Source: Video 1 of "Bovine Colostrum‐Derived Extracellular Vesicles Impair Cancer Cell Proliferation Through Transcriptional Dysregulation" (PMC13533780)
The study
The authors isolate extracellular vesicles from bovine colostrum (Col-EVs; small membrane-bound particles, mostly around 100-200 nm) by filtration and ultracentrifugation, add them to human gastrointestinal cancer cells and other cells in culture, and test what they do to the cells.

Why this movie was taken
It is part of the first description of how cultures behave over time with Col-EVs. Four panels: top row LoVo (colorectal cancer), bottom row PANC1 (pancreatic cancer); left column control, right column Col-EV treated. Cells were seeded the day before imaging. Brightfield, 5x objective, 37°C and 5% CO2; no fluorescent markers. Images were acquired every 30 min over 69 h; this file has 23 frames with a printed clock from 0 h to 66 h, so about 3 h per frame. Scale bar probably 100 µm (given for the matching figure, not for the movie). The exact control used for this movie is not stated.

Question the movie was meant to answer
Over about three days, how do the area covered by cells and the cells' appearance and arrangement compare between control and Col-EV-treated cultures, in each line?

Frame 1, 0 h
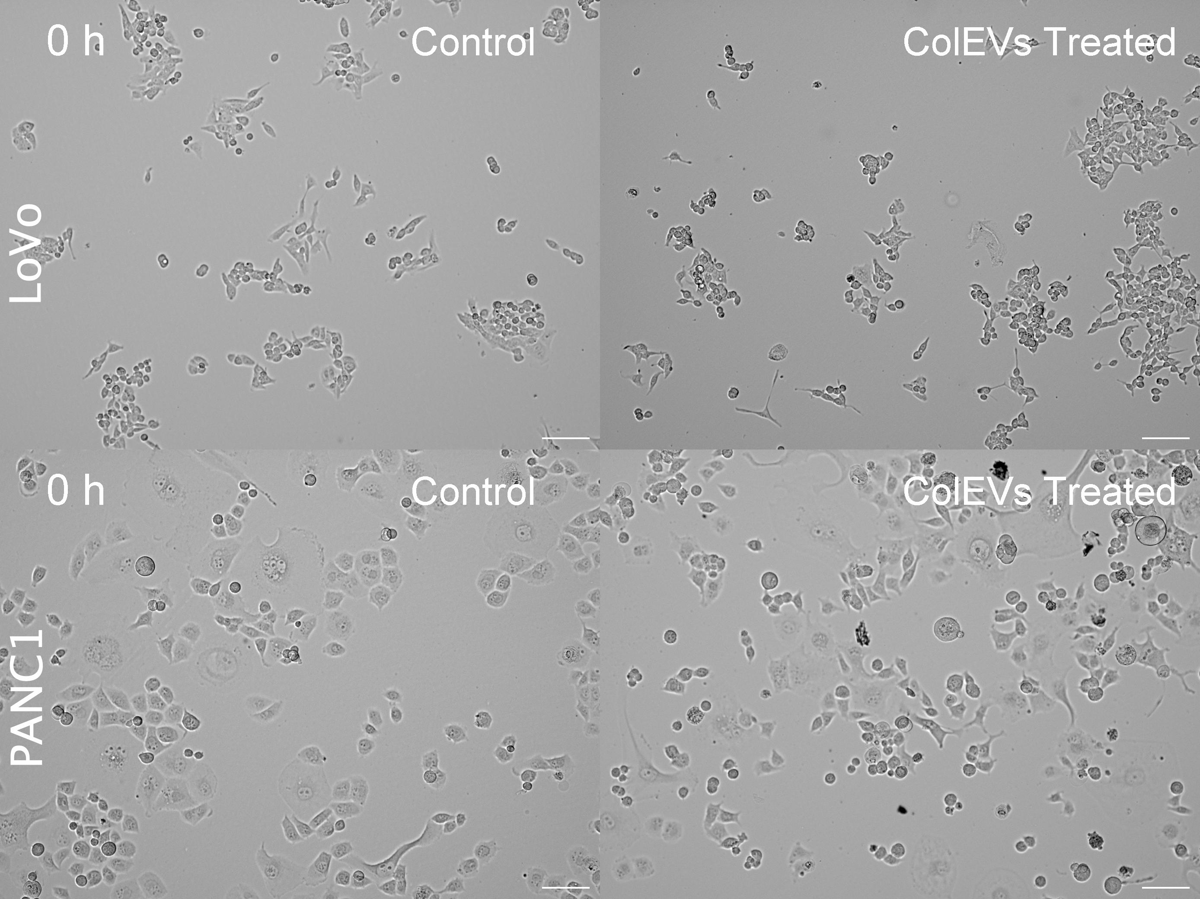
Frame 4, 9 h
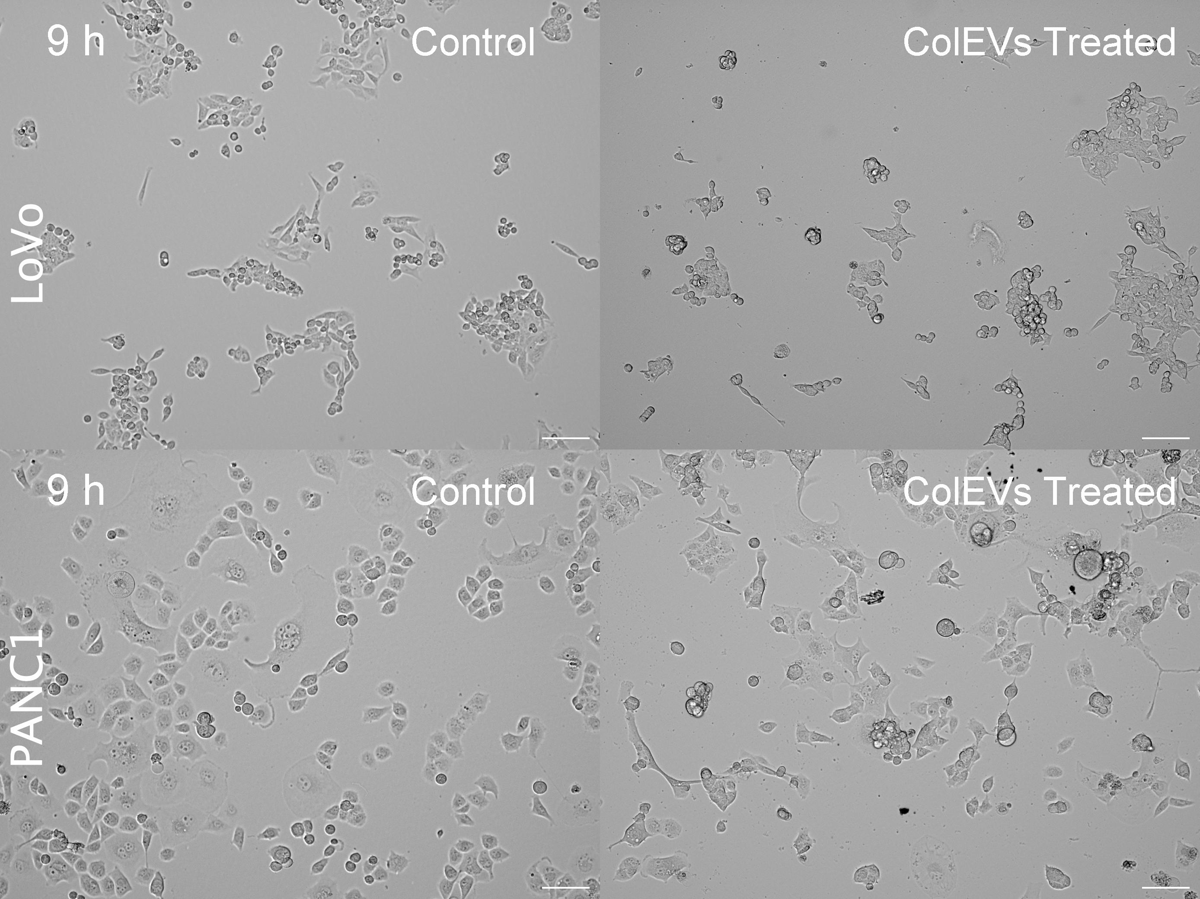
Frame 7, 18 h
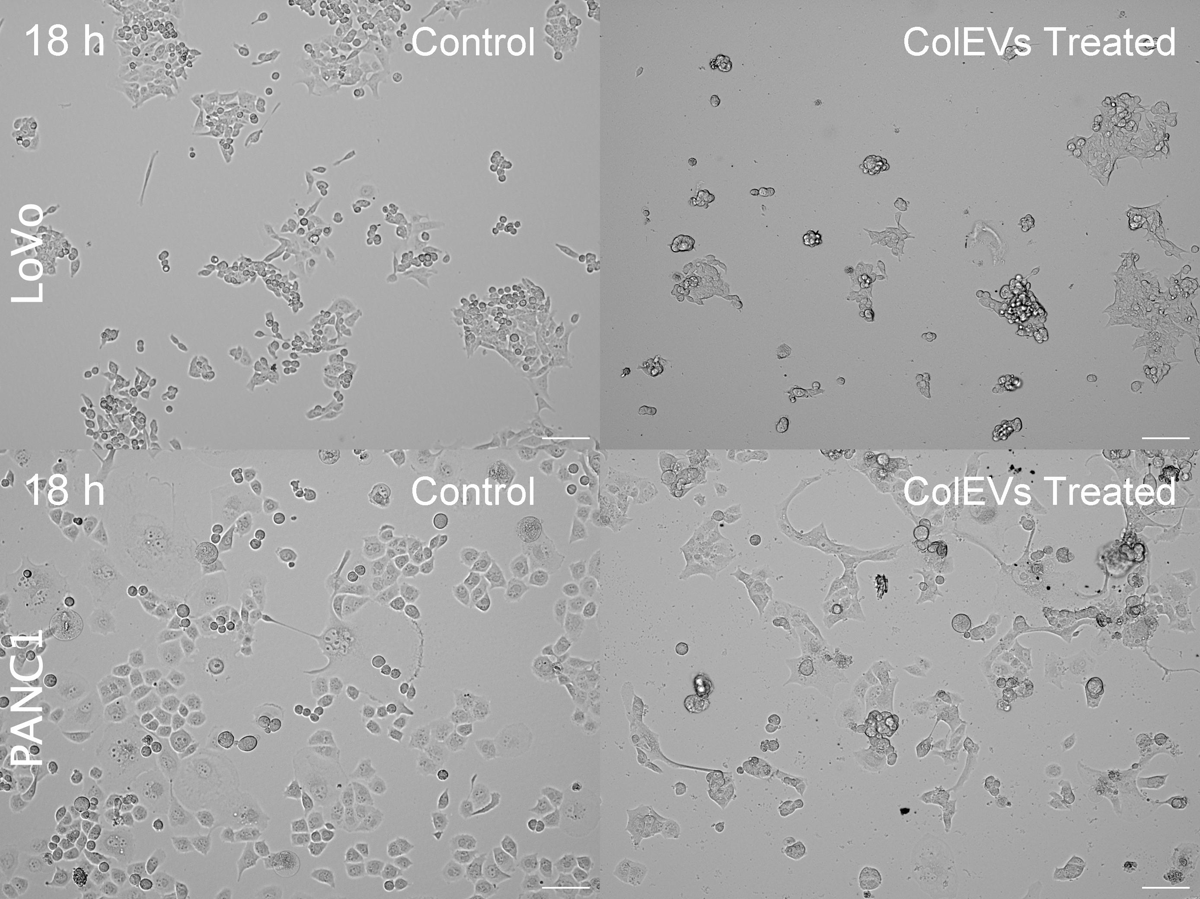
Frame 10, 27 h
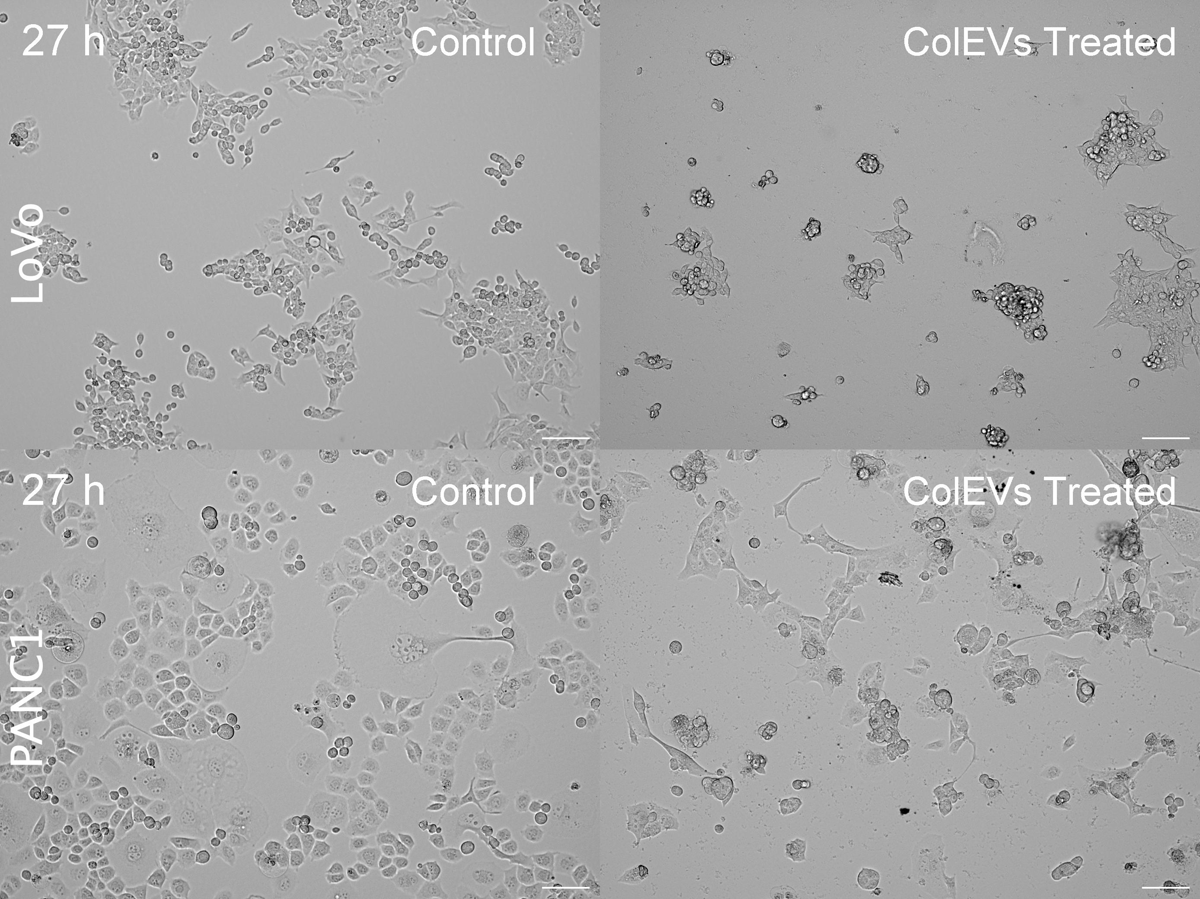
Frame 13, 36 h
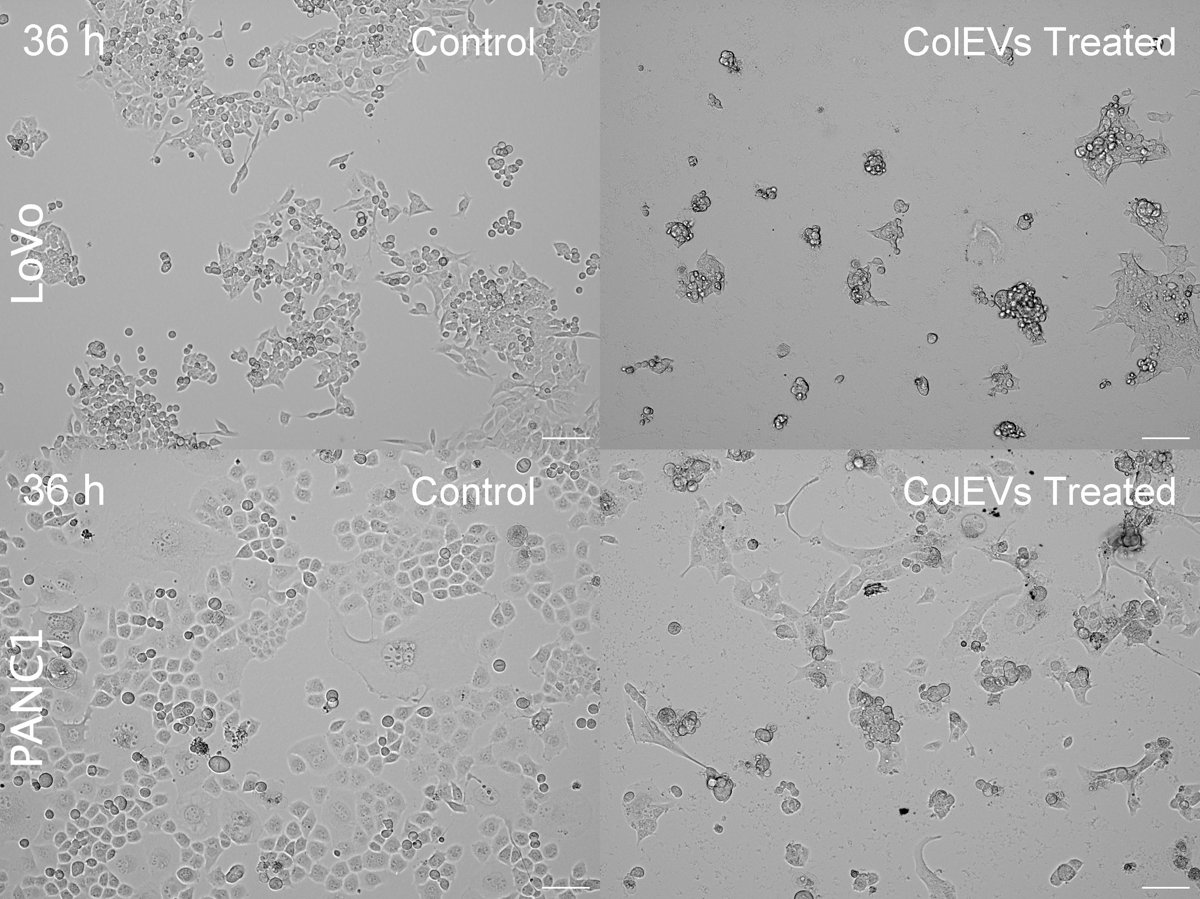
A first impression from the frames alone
Sister LoVo islands in the same well take opposite shapes: heaped mound, flat sheet, or flat then heaped. Frames: the middle large island heaps by 6-9 h, the upper one flattens and then heaps from about 21 h, and the largest stays flat with pointed margins to 66 h. Most small groups become knots, but a few respread. Inference: cohesion plus contractility competes with substrate grip near a switching point, so prior attachment, local vesicle dose or clonal differences could decide the outcome. A uniform toxic or antiproliferative effect would not predict this split.

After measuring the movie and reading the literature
Treated LoVo islands all shrink, then heap unevenly
In one field of colon cancer cells given colostrum vesicles, all ten cell groups large enough to follow shrank within a day while none of nine untreated ones did, but they then piled up at different times and to different degrees, for reasons the movie does not reveal.

What holds firmly is retraction. Between 3 and 24 h, 10 of 10 vesicle-treated LoVo groups over 800 px lose area, against 0 of 9 untreated (medians x0.78 and x1.69). With smaller groups included it is 19 of 22 against 1 of 19, and by 36 h only 12 of 22 remain smaller, though debris blurs late small outlines.

The first reader's contrast sits on top of this. The middle island heaps early (mound fraction 0.21 at 9 h, 0.61 at 24 h), the upper stays flat to 18 h and then heaps (0.58 at 66 h), and the largest keeps flat, pointed margins. 'Opposite shapes' overstates it: the largest also dips in area before recovering, accumulates rounded patches (0.24), and the lobe above it separates and heaps. All 6 followed regions gain mounding by 66 h. The largest is cropped, so its full state is unknown.

I read this as one retraction response with heaping of variable onset and extent, at 0.55. The tests did not make it tidier. If all islands followed one delayed path, their curves should match after shifting; instead slopes differ 2.6-fold, late dark levels run from 0.24 to 0.44, and the largest never reaches 0.25. A different stable state for that island is therefore not excluded.

Nor could I find what decides an island's course. The middle island began partly piled, which looked explanatory, but initial darkness predicts later darkness equally well in untreated cells (rho 0.60 in both at 24 h) and does not predict darkening or area loss in treated groups over 800 px. Upper and largest start alike yet diverge. Size, the natural candidate from active-wetting theory, shows no relation with 24 h area loss (rho -0.03 over 800 px), and with small groups included leans the wrong way. Prior attachment, clones and local vesicle dose remain untested. One of five untreated regions also mounds, to 0.50, while doubling in area, so mounding alone is not treatment-specific.

Cohesion and contractility against grip is the authors' own frame: they report a 'dewetting-like response', compact aggregates, and altered integrin beta-1 and MYH9; EpCAM/Trop2 work shows the same balance in other carcinoma cells. The movie measures neither force nor adhesion. The split does not argue against uniform toxicity, since unequal islands could respond unequally to a uniform effect; the paper's death assays bear on that better. I found no within-well comparison in the text read or the supplement legends, but the figure images could not be opened. What is left as new is a description from one field, three large islands.

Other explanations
1) Size-dependent active wetting. For: the 3 large islands order by size (6074, 8904, at least 9318 px) in extent and delay of heaping and the largest recovers its area; theory has a critical size. Against: no size relation with 24 h area ratio (over 800 px rho -0.03; over 250 px -0.42, p=0.05, opposite in sign to the prediction); left-mid (2983 px) retracts only x0.89 and heaps later than middle. 0.10. 
2) Prior state or clonal variety of LoVo. For: 1 of 5 untreated regions also mounds (0.50), LoVo clones differ in vimentin, the middle island starts piled. Against: initial darkness does not predict response; upper and largest start alike (mound 0.01 and 0.02) and diverge; 0 of 9 controls shrink. As main source of the split 0.15. 
3) True switch into separate stable fates. For: the largest is still mostly flat at 66 h with a lower plateau. Against: intermediate islands and gradual rises. 0.10. 
4) Uneven vesicle or aggregate dose: unseen; casein/lipid aggregates are reported in the preparation. 0.07. 
5) Focus/contrast artefact: a real frame 1-2 change, but same-frame islands differ and outlines shrink after frame 2. 0.03.

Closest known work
Nearest: PMC13533780 (source, opened in passages): same cells, agent and dewetting-like compaction; what remains new is only the within-field description of unequal onset and extent. 
PMC8786814 (opened by keyword): theory in which traction versus contractility gives spreading or retraction with a critical size, citing earlier wetting experiments; no LoVo or vesicles, and my size test did not support it. 
PMC11696905 (opened by keyword): EpCAM/Trop2 loss alters contractility and gives opposite wetting of MCF7 spheroids; same balance, but genetic and between conditions. 
PMC12442610 (opened by keyword): RAB5A promotes wetting of breast spheroids; opposite direction. 
PMC2033656 (opened by keyword): LoVo clones differ in vimentin; no treatment of islands over time. 
PMC12845320 (abstract opening only): review of bovine colostrum and milk exosomes in cancer.

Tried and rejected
Initial darkness as cause: the treated correlation (over 800 px: 0.75, 0.60, 0.73 at 15, 24, 36 h) is matched in control (0.78, 0.60, 0.80); over 250 px treated it fades to about 0 by 48-66 h for thresholds -20 and -30. Over 250 px, initially darker groups lose slightly less area (rho with area ratio 0.45, p=0.04), against piling promoting retraction. 
Size: see rivals. Size correlates positively with dark gain at 66 h (0.26-0.83) and with dark fraction at 66 h (0.50), which would mean larger groups heap more, the reverse of large-stays-flat; debris halos and edge pixels confound small groups. Size against area ratio at 36 h over 250 px is -0.62, likewise opposite to the prediction. 
A plate deposit at x987, y238 was excluded from checks (it was included). No repeated or spliced frames suggested.

